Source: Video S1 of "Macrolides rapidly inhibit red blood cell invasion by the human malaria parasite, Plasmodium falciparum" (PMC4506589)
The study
The authors culture blood-stage Plasmodium falciparum, the human malaria parasite, in human red blood cells (erythrocytes) and test whether macrolide antibiotics such as azithromycin affect the parasite's asexual blood stages, including merozoites, the extracellular form released when a mature schizont ruptures.

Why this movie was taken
It appears to be the no-drug reference for the live filming; the caption names no drug, while the companion Video S2 is with azithromycin. Late schizonts in diluted culture settled as a monolayer in a glass-bottomed dish at 37 °C and were watched until rupture. Single greyscale transmitted-light view, with no fluorescent marker shown; the large rounded cells are erythrocytes. The line is probably D10-PfPHG, the paper's default. Coloured arrows may be overlaid to point out individual merozoites. The printed clock runs from 0.0 to 146.8 s, roughly 0.4 s per distinct frame. No scale bar is visible in the frames supplied.

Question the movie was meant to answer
After release, what happens to individual merozoites and to the red blood cells they touch, and over what time?

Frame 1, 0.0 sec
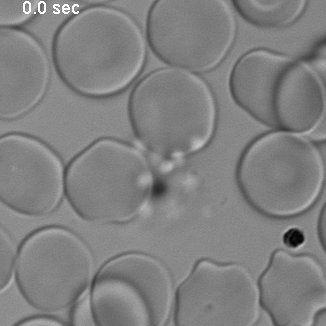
A *Plasmodium falciparum* schizont has evidently just burst, scattering its merozoites among uninfected erythrocytes. No intact host cell encloses the cluster of small refractile bodies, and they lie around a dark, compact residual body, the haemozoin (crystallised haem) left from the haemoglobin the parasite digested. The rupture itself is not shown. About eight merozoites can be made out, some blurred because they lie out of the focal plane. A second, sharply focused dark clump farther off is probably haemozoin from another parasite.

Several merozoites already lie against the two nearest erythrocytes, but contact alone does not show attachment or invasion. The upper cell's margin looks uneven where they cluster, which could be early deformation or simply overlap. Most distant erythrocytes are smooth; two have irregular outlines but no visible merozoites, so shape alone does not mark invasion.

From other work, a merozoite attaches, deforms the erythrocyte, reorients its apical end, secretes rhoptry and microneme proteins, forms a tight junction and drives itself in with an actomyosin motor, usually within a minute. The erythrocyte often crenates (echinocytosis) afterwards, then recovers. Merozoites lose infectivity within minutes, so this apparently drug-free sequence gives the baseline against which azithromycin's effect can be judged.

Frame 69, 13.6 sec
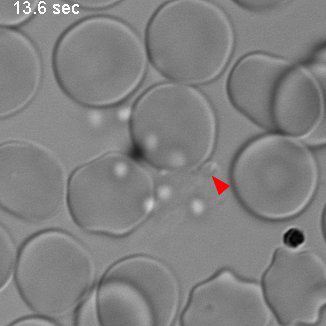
The merozoites are dispersing from the burst site and beginning to sample erythrocyte surfaces. The tight cluster has opened into about nine or ten distinguishable parasites, more than I counted before because they have separated or come into focus. Some have gone past the far side of the upper erythrocyte, and others lie against or over both neighbours. The residual body has shifted into the cleft between those two cells, mostly between about 5 and 7 s. Merozoites are not known to swim, so the spread probably reflects release recoil, local flow and Brownian motion, with brief surface contacts.

The arrowed merozoite moved along the upper erythrocyte's lower edge and now sits just off it as a faint body. The nearby membrane looks slightly drawn out toward it, perhaps through adhesion, though a focus change could mimic this. No parasite has visibly entered a cell. The upper cell remains rounded, so the uneven margin noted earlier was probably mostly overlap. A distant irregular erythrocyte also changes outline with no merozoite visible on it.

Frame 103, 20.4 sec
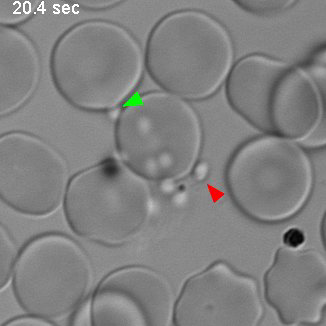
The central erythrocyte (the "upper cell" of earlier notes) has just given the first strong response to merozoites. At 14.8 s its outline narrows and dark folds open around the merozoites lying over its lower part; the folds are shallower by 16 s and the cell is nearly smooth by about 17–18 s. In other work on several strains including D10, strong deformation of this kind, often under a few seconds long, marks the merozoites most likely to go on to invade (PMC4344246). Membrane wrapping or pulling by one of these parasites is the likely cause, though which one cannot be told. None has visibly entered.

Other merozoites have moved from passing contact to sustained attachment. The red-arrowed one stays at this cell's lower edge for about 6 s, even as the cell shifts, which favours adhesion over chance collision. Its outline changes from compact to two-lobed to elongated, so it may be rolling or reorienting, but its apical end cannot be resolved. Since it becomes bright without entering, its earlier faintness was probably mostly focus.

The newly green-arrowed merozoite remains in the cleft between the central erythrocyte and its upper-left neighbour, so either could be its target. A small dark granule that appears beside the merozoites below may be a haemozoin fragment.

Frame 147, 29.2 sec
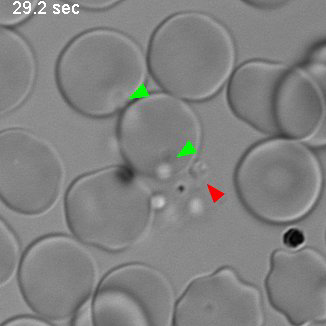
Two merozoites may be moving from attachment toward entry, the first hint of penetration so far. The upper green-arrowed merozoite stays bright in the cleft until about 23 s, then stops being a separate body. By 28–29 s the upper-left erythrocyte has a small notch and a pale patch at that spot, so that cell now looks like the likelier target. This would fit membrane wrapping, but overlap could look similar.

The newly green-arrowed merozoite stays over the lower part of the central erythrocyte, where that cell folded strongly some 8 s earlier, while others nearby move. It shrinks to a small, dark-rimmed spot by 26 s and is only a faint smudge by 29 s. A dent, a pause and then a loss of contrast over several seconds is the order expected of invasion; in D10 and other strains about 9–13 s of pre-invasion contact is followed by 10–11 s of entry (PMC4344246). Leaving focus could still mimic this.

The red-arrowed merozoite holds its position at the edge but turns faint and mottled after 26 s, more likely a tilt or focus change than entry. No erythrocyte has yet crenated in response.

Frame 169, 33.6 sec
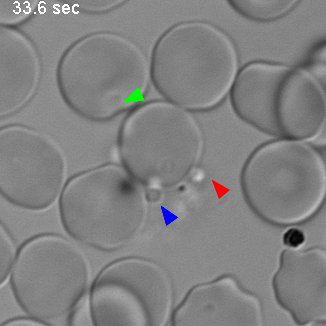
Two merozoites now look more likely to have entered erythrocytes, within about 34 s of the start of the movie. In the upper-left erythrocyte, the pale patch resolves into a faint, ring-like spot inside the outline, beside a margin that remains slightly flattened. This fits a merozoite being sealed into a parasitophorous vacuole, though a parasite lying above or below the cell could look similar. In the central erythrocyte, the earlier smudge persists as a faint ring while the margin becomes sharp and round again, so the blurred edge reflected either brief deformation or focus.

The red-arrowed merozoite remains outside. Another merozoite drifts alongside it at about 31–33 s, then a single bright body remains at the edge, so its mottling was not entry. The newly blue-arrowed merozoite changes from a bright body to a dark-rimmed ring between the central and lower erythrocytes. It may be attaching or turning, but focus could explain this. Neither probable host has crenated, so any such response must come later.

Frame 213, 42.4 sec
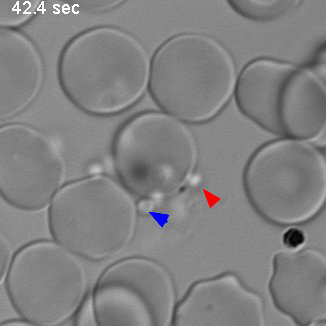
The invasion of the upper-left erythrocyte now looks more convincing. Its faint ring stays inside the outline as the central erythrocyte moves away and the host becomes round again, as expected if the merozoite is sealed in a vacuole. That rounding suggests the earlier flattening was at least partly pressure from the neighbour. The central cell's fainter ring also persists, keeping its place in the lower part of the cell until about 42 s, when a blurred merozoite passing over the cell begins to cover it. Entry there is likely but not proven.

The red-arrowed merozoite has held the central cell's edge for over 25 s without entering, so stable adhesion need not lead promptly to invasion. Another merozoite joins it at about 37 s, then passes over the cell as the blurred body, more likely surface movement than penetration. The blue-arrowed merozoite turns bright and then ring-like again while staying outside, consistent with rocking or focus change. The residual body drifts over the central cell, while another merozoite reaches the left erythrocyte. Neither probable host has crenated.

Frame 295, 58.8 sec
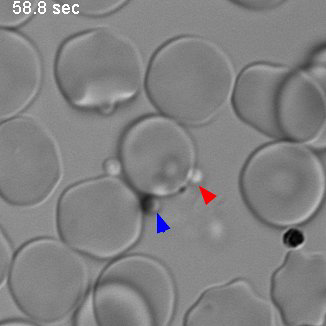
Both probable hosts begin to change shape at about 50 s. In the upper-left erythrocyte the ring drifts to the lower margin by about 49 s, a dark pit forms there by 50 s, and the edge then flattens with bright folds and angular corners by 54–59 s while the upper margin becomes uneven. No neighbour presses on this edge. The delay of about 15–20 s after probable entry fits early echinocytosis, though averages of 31–38 s are reported (PMC4344246). A small ringed body now protrudes from the deformed edge. Since the ring reached that spot from inside the outline, it may be the internalised merozoite pushing the membrane outward, but one still attached outside could look similar.

The central erythrocyte folds strongly again at 49.2–49.6 s beneath the merozoites lying over it and beside the red-arrowed one, then starts to contract: its diameter, steady until then, is down by roughly 8–9% by 58.8 s. A right-hand neighbour keeps its size, so focus or scale is not the cause. This may be the same post-invasion response in another form. A newly green-arrowed dark spot within its outline appears at about 51 s and fades by 59 s; it could be another entering merozoite or a dimple.

The red-arrowed merozoite remains attached outside, while the residual body drifts against the blue-arrowed one.

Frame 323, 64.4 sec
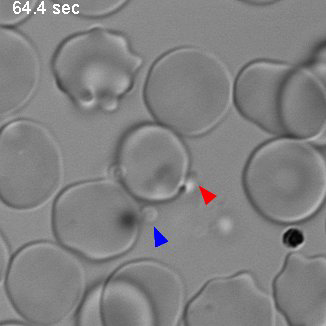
The upper-left erythrocyte is now undergoing clear echinocytosis, strengthening the case that a merozoite has breached or entered it. Its lower margin buckles first. A bump then rises on the opposite margin by about 61.6 s, and points spread along the right side by 62–64 s. Spread across the cell within seconds suggests a whole-cell response, such as calcium entry or ion and water loss altering the membrane and its skeleton, rather than a local push. In other work this typically follows entry, but merozoites blocked before entry can also trigger it (PMC4344246), so it shows that the parasite engaged the host more securely than that it is inside.

The lower edge now carries two rounded protrusions, one enclosing a dark pit. The ringed body noted earlier may therefore be a membrane projection, and the parasite can no longer be located confidently.

The central erythrocyte contracts further, to about 85% of its starting diameter, and stays free of points while its margin thickens. Dark spots deepen near its lower edge, beneath or beside the attached merozoites, perhaps as membrane dimples. The red-arrowed merozoite is still attached outside. The residual body slips over the lower erythrocyte between about 60.8 and 61.6 s, leaving the blue-arrowed merozoite behind, so the two were not firmly bound. The merozoite in the cleft between those erythrocytes fades to a faint ring, which could be focus or early entry.

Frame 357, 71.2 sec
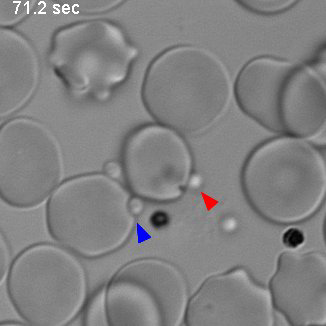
The lower erythrocyte has now deformed strongly around the blue-arrowed merozoite. Its margin is smooth at 68.0 s, deeply indented around the parasite at 68.8 s, shallower at 70.0 s and nearly round by 71.2 s, with the merozoite still outside at the edge. Such a rapid dent and recovery suggests that strong adhesion pulled the membrane partly around the parasite before it relaxed. In other work, this phase precedes tight-junction formation and entry. The residual body passed beside the merozoite just beforehand, but had separated by the deepest dent, so a simple push from it is less likely.

The merozoite in the cleft reappears as a bright, separate body on the same host's upper edge, so its earlier fading was focus, not entry. That margin also looks briefly disturbed at 68.8 s.

The upper-left erythrocyte remains crenated, its points now more evenly spaced. The central erythrocyte shrinks more slowly, to about 82% of its starting diameter, with a slightly angular outline. The red-arrowed merozoite stays outside it, beside a dark notch that is the small granule seen below this cell since about 15 s. The granule has kept one place on the glass, so it does not mark an attachment site.

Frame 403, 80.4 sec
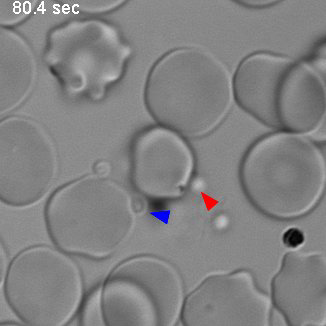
The lower erythrocyte has deformed around the blue-arrowed merozoite a second time and again recovered. Its margin is smooth at 76.0 s, strongly buckled and folded at 77.6 s, only locally disturbed at 78.8 s and rounded by 80.4 s, with the parasite still outside as a faint ring. Repeated dents about 9 s apart suggest renewed pulling or wrapping by an attached merozoite that has not yet committed to entry; deformation in several waves is known from other work (PMC4344246). The residual body crossed the merozoite just beforehand, as it passed close before the first dent, so my case against a mechanical trigger is weaker.

The central erythrocyte contracts again, to about 76% of its starting diameter. Much of this comes at 78.0–78.4 s, when the dark spots near its lower edge fade from view and the cell becomes rounder with a thick bright rim; its side facing the lower cell is then dented at 78.8 s. Such a quick change looks like a switch of shape toward a sphere rather than slow water loss alone.

The merozoite on the lower host's upper edge now sits on a slightly pointed margin as the central erythrocyte shifts away, suggesting a tether. The upper-left erythrocyte's crenations sharpen, and its lower pit now looks ring-like; this could be the parasite or a membrane fold. The red-arrowed merozoite stays close to the shrinking central cell.

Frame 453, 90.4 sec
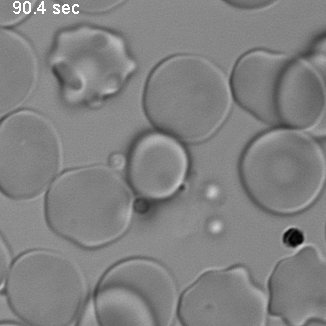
The red-arrowed merozoite has separated from the central erythrocyte after more than 70 s at its edge, so this attachment was reversible and never sealed into a tight junction. The host helped to open the gap: it contracts to about 71% of its starting diameter by 90.4 s, and its margin had already drawn back from the almost stationary merozoite before the parasite moved off at about 88–90 s. Failure to reorient or engage its invasion ligands could explain why it never entered, as could fading infectivity. The dark granule stays where it has been on the glass, so it belongs to neither the merozoite nor the host.

The central erythrocyte's lower margin rounds up between 85.6 and 87.2 s, leaving a small, nearly circular cell with a thick rim. This looks like sphering, perhaps after invasion, though no parasite can be seen inside.

The lower erythrocyte shows no third strong dent. The blue-arrowed merozoite sharpens into a dark-rimmed ring against its edge, and the residual body drifts beside it and then over it. Another, blurred merozoite slides past below them at about 86–88 s. The merozoite on this host's upper margin shifts toward the central cell without entering. The upper-left erythrocyte stays crenated, with its lower pit widening into a dark fold, which favours membrane folding there over a visible parasite.

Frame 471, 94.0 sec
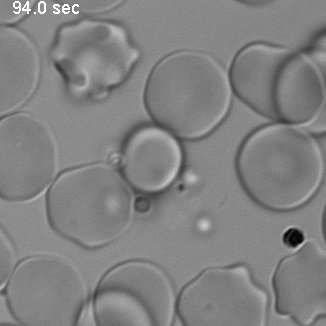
The released merozoite is still contacting the erythrocyte surface but has not re-formed a stable attachment. The red-arrowed parasite, which I take to be the upper of the two bright, out-of-focus bodies, stays clear of the central cell until about 93.6 s, then lies beside its margin at 94.0 s. The small, sphere-like host does not dent, so this is probably a chance re-encounter driven by flow and Brownian motion, with no sign of commitment to entry.

The blue-arrowed merozoite stays outside as a dark-rimmed ring at the lower erythrocyte's edge, in the same place it has held since about 84 s. The residual body moves off it and passes over the lower cell as a dark smudge at 92.0–92.8 s, toward the cleft with the central cell. A pale patch then appears inside the lower cell's outline by 93.6–94.0 s. A bright, blurred merozoite had slid past this edge a few seconds earlier, so the patch is probably that parasite moving over the cell out of focus; entry is not shown.

The merozoite between this cell and the central one remains outside, and the upper-left cell remains crenated. The central cell has stopped shrinking.

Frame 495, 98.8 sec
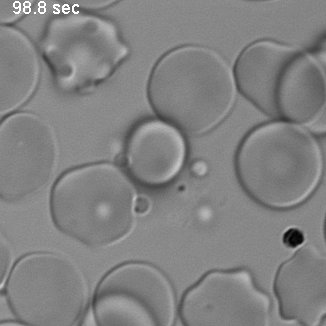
Merozoites are still contacting erythrocytes nearly 100 s after the movie began, but none visibly commits to entry here. What looked like one merozoite in the cleft between the central and lower erythrocytes resolves by 96.4 s into a blurred bright body and a fainter ring, probably two stacked parasites. The ring settles against the central cell, whose margin shows a bright fleck beside it at 98.8 s. That could mark early adhesion, but the cell stays small and round.

The pale patch on the lower erythrocyte becomes a rounder bright spot and shifts toward the cell's middle. It resembles the out-of-focus free merozoites, so a parasite moving over the surface is likelier than a dimple or one sealed in a vacuole. The blue-arrowed merozoite is a different body: it remains the ring fixed at this cell's edge. At 98.8 s the margin beside it brightens and starts to fold inward, with the residual body no longer nearby, so this merozoite is probably still able to pull on the membrane and the earlier dents need not have been pushes.

The red-arrowed merozoite separates again, so its re-encounter did not hold. The upper-left cell stays crenated.

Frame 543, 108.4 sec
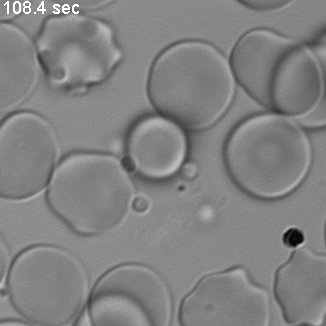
The lower erythrocyte dents a third time beside the blue-arrowed merozoite, and again recovers. Its margin folds inward around the ringed parasite at 99.2–100.0 s, is nearly smooth by about 101 s, and leaves the parasite outside. No residual body is seen beside it this time, which favours adhesion by the merozoite over a mechanical push. The cell later draws away from the ring, which stays put, so that contact was not firm and the parasite may be resting on the glass.

Other contacts remain loose. The red-arrowed merozoite drifts away from the central cell until about 103–105 s, then returns and touches its margin by 108.4 s, looking fainter and more ring-like as it changes focal depth. The host stays small and round without denting, so this is another encounter without visible commitment, probably driven by flow and Brownian motion.

The ringed merozoite in the cleft becomes a dark, compact body touching both the central and lower erythrocytes. Its persistence there as the lower cell shifts suggests adhesion, to a cell or to the glass, though wedging is possible.

The bright spot over the lower erythrocyte moves to its right side and disappears by 103.6 s, supporting a surface or out-of-focus merozoite over one sealed inside. The upper-left erythrocyte remains crenated about 50 s after onset, with no recovery yet.

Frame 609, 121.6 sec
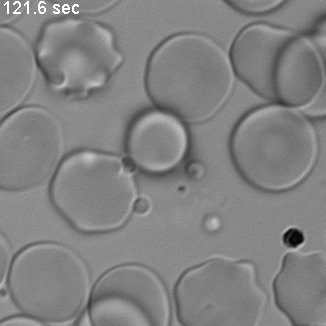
The lower erythrocyte is starting to respond again, this time beside the dark, compact merozoite wedged against the central cell. The parasite holds that position for the whole interval, and only at 121.6 s does the lower cell's adjoining margin buckle into a small, bright fold. After lasting contact, this probably marks stronger adhesion pulling on the membrane, although the two cells could be squeezing the parasite between them. It remains outside, and the central cell stays round.

A blurred merozoite, possibly the one lost from view at 103.6 s, crosses the lower cell between 110.4 and 112.8 s, reaches its upper margin by 115.2 s and lingers there. Such rapid travel argues against an internalised parasite, and slowing at the edge suggests weak attachment. The lower cell also drifts back against the ringed body on its right, with at most slight distortion there.

The red-arrowed merozoite stays beside the central cell without deforming it. The upper-left erythrocyte remains crenated for more than 60 s, still without recovery.

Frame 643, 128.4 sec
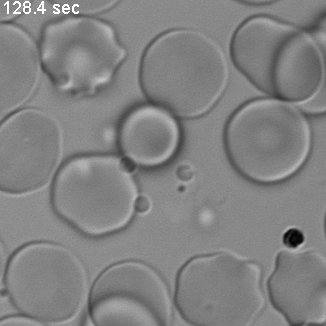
The dark, compact merozoite has again stopped short of entry: the lower erythrocyte's fold beside it is gone by 122.8 s, about a second after it appeared. The parasite stays outside, between the two erythrocytes, and keeps almost the same place while the central cell shifts, so it may be resting on the glass as much as adhering to either cell. Elastic recovery of the membrane skeleton would follow release of a weak pull or of brief squeezing between the cells; neither implies a tight junction.

The lower cell shows another small inward kink at its upper-left margin at 124.8 s, beside the pale patch I read as a lingering merozoite. The patch persists more faintly after the kink smooths, so it may be partly a membrane dimple. The edge beside the ringed merozoite also kinks briefly at 126.4 s, but recovers by 127.2 s.

A blurred body, probably another free merozoite, brightens beside the central cell from 126.4 s. The red-arrowed merozoite now lies clear of that cell, confirming another failed contact. The upper-left erythrocyte remains crenated.

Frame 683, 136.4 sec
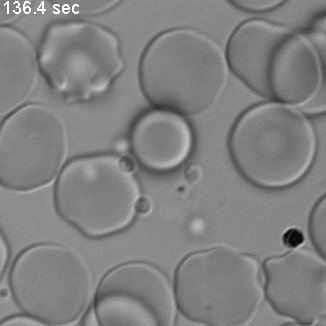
The dark, compact merozoite is no longer held between two hosts, and it may not be held by either. As the central cell moves off between about 132 and 136 s, by roughly a micrometre, the parasite stays beside the lower cell's corner instead of following, so squeezing between the cells cannot explain its position any longer. But it has kept the same spot since about 99 s while both erythrocytes shifted around it, as has the ringed merozoite on the lower cell's other side. Adhesion to the glass would explain this at least as well as adhesion to the lower cell. Its contrast softens to a pale-centred ring that slightly overlaps the host's edge. It could be tilting or beginning to be wrapped, but a focus change could look the same, and the nearby membrane shows no sustained dent.

The blurred body beside the central erythrocyte moves with that cell and down toward the cleft, through weak tethering or shared flow. The red-arrowed merozoite moves around the granule and ends near the central cell's margin without deforming it. The pale patch stays with the lower cell, fitting either a surface-bound merozoite or a dimple.

The upper-left erythrocyte remains crenated nearly 80 s after onset. Its points look slightly blunter at 136.4 s, too little to call recovery.

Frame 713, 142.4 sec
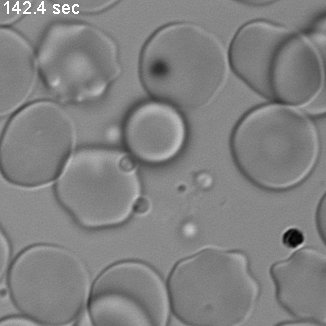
The merozoite at the lower erythrocyte's corner becomes a pale ring inside that cell's outline at about 139 s, but entry is not shown. The host drifts past it by somewhat less than a micrometre while the ring holds its place, as does the ringed merozoite on the same cell's right edge. The host is therefore probably sliding over parasites resting on the glass. Its margin shows no deep dent, and its pale patch fades.

A dark body sharpens over the smooth erythrocyte above the central one from about 139 s, moving inward from near their contact. It is probably the residual body or other free haemozoin drifting into focus; an internal parasite would take hours to make such pigment.

The red-arrowed merozoite moves away from the central cell again, while the blurred merozoite keeps pace with that cell, through tethering or flow. The upper-left cell's crenations soften on the right but persist, and softer focus could explain this.

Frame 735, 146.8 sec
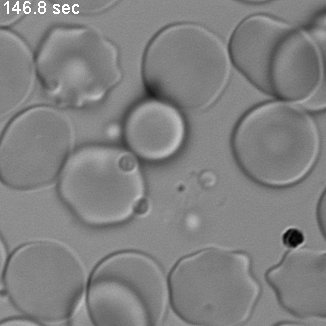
The movie ends with one erythrocyte still in echinocytosis, another rounded to a small sphere-like cell, and several merozoites still outside their neighbours. The upper-left cell keeps its points about 90 s after onset, and those on its right side are crisp again, so their earlier softening was focus rather than recovery. In other work recovery takes 5–10 minutes (PMC4344246), so its absence here is expected. The central cell has held about 70% of its starting diameter since about 90 s, with no points and no visible parasite inside, so its response is just as lasting as the crenation.

The lower erythrocyte drifts a little farther in the same direction over the pale-ringed merozoite, which lies farther within its outline yet hardly moves, as does the ringed one at its edge. A parasite sealed inside should travel with its host, so this one is probably beneath it on the glass. That host stays uncrenated.

The dark body slides across the smooth erythrocyte and by 146.8 s is in its cleft with the central cell, supporting free haemozoin or a residual body rather than an internal parasite. The blurred merozoite stays beside the central cell, and the red-arrowed one remains detached.

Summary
*Plasmodium falciparum* merozoites survive only by entering a new erythrocyte, moving from weak adhesion to host deformation, tight junction and motor-driven entry (known from other work). Here a just-ruptured schizont has scattered about ten merozoites at 0.0 s, probably carried against neighbours by flow and Brownian motion. Two erythrocytes then respond lastingly. The central one folds strongly at 14.8–16 s, a merozoite over the same spot fades to a faint ring by 29 s, and the ring persists to about 42 s. It folds again at 49.2–49.6 s, then contracts to about 70% of its starting diameter by 90 s and stays there, while a right-hand neighbour keeps its size. The upper-left one takes in a faint ring between 24 and 34 s, buckles at about 50 s, is clearly crenated by 62–64 s and stays so to 146.8 s. A third, lower erythrocyte dents beside the blue-arrowed merozoite at 68.8, 77.6 and 99.2 s, recovering each time. The red-arrowed merozoite stays at the central cell for over 70 s, then separates by 90.4 s as that cell shrinks.

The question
The movie answers this for a few merozoites. Two probably enter, one into each responding host, within about 35 s of the start. The order and pace fit published averages: about 9–13 s before entry, 10–11 s for entry, then echinocytosis, on average 31–38 s later, after 73% of D10 invasions (PMC4344246). The response here begins sooner, some 15–20 s after entry. Entry itself was never resolved. It rests on rings and host responses, and echinocytosis can occur without entry when late steps are blocked (PMC4344246). The red-arrowed merozoite attached reversibly. The blue-arrowed one caused or accompanied repeated dents without visible entry, and others touched cells without lasting effect. One untreated rupture cannot give an invasion rate. In the companion azithromycin movie I saw no erythrocyte crenate or shrink in 180 s, sampled about every 3 s, but that is also a single rupture.

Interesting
1. The central erythrocyte became a small, high-contrast, round cell without points (50 to 90 s). The final ratio of about 0.7 is close to what I would expect if a normal disc became a sphere of unchanged volume, so membrane may have been folded or lost rather than water alone; this is an estimate. Several merozoites lay on this cell, so multiple entry or an unsealed entry site is possible. Erythrocytes attacked by merozoites lacking AMA1 or the sheddase SUB2 often stay rounded and later lyse (PMC7723409). The contraction is certain, its cause is not. Z-stacks with a membrane dye, a calcium reporter and labelled merozoites, filmed for 20 minutes, would separate these.

2. The lower erythrocyte dented three times without crenating. Deformation is therefore separable from commitment to entry. In other work cytochalasin D stops merozoites deforming and entering erythrocytes yet leaves echinocytosis intact (PMC4344246). I am fairly confident of the dents. The residual body passed close before the first two but was not seen beside the third, so a simple push is unlikely to explain them all. Blocking RH5–basigin would show whether this stalled merozoite resembles one halted at that step.

3. Uninvaded merozoites increasingly look like round, pale-centred rings, and two kept their places for 45 s or more while erythrocytes slid past. They probably stick to the glass, perhaps as infectivity fades. Confidence in the second part is low, because focus alters their look and similar rings appear in the azithromycin movie. Timed z-stacks, viability dyes and delayed addition of fresh erythrocytes would test this.

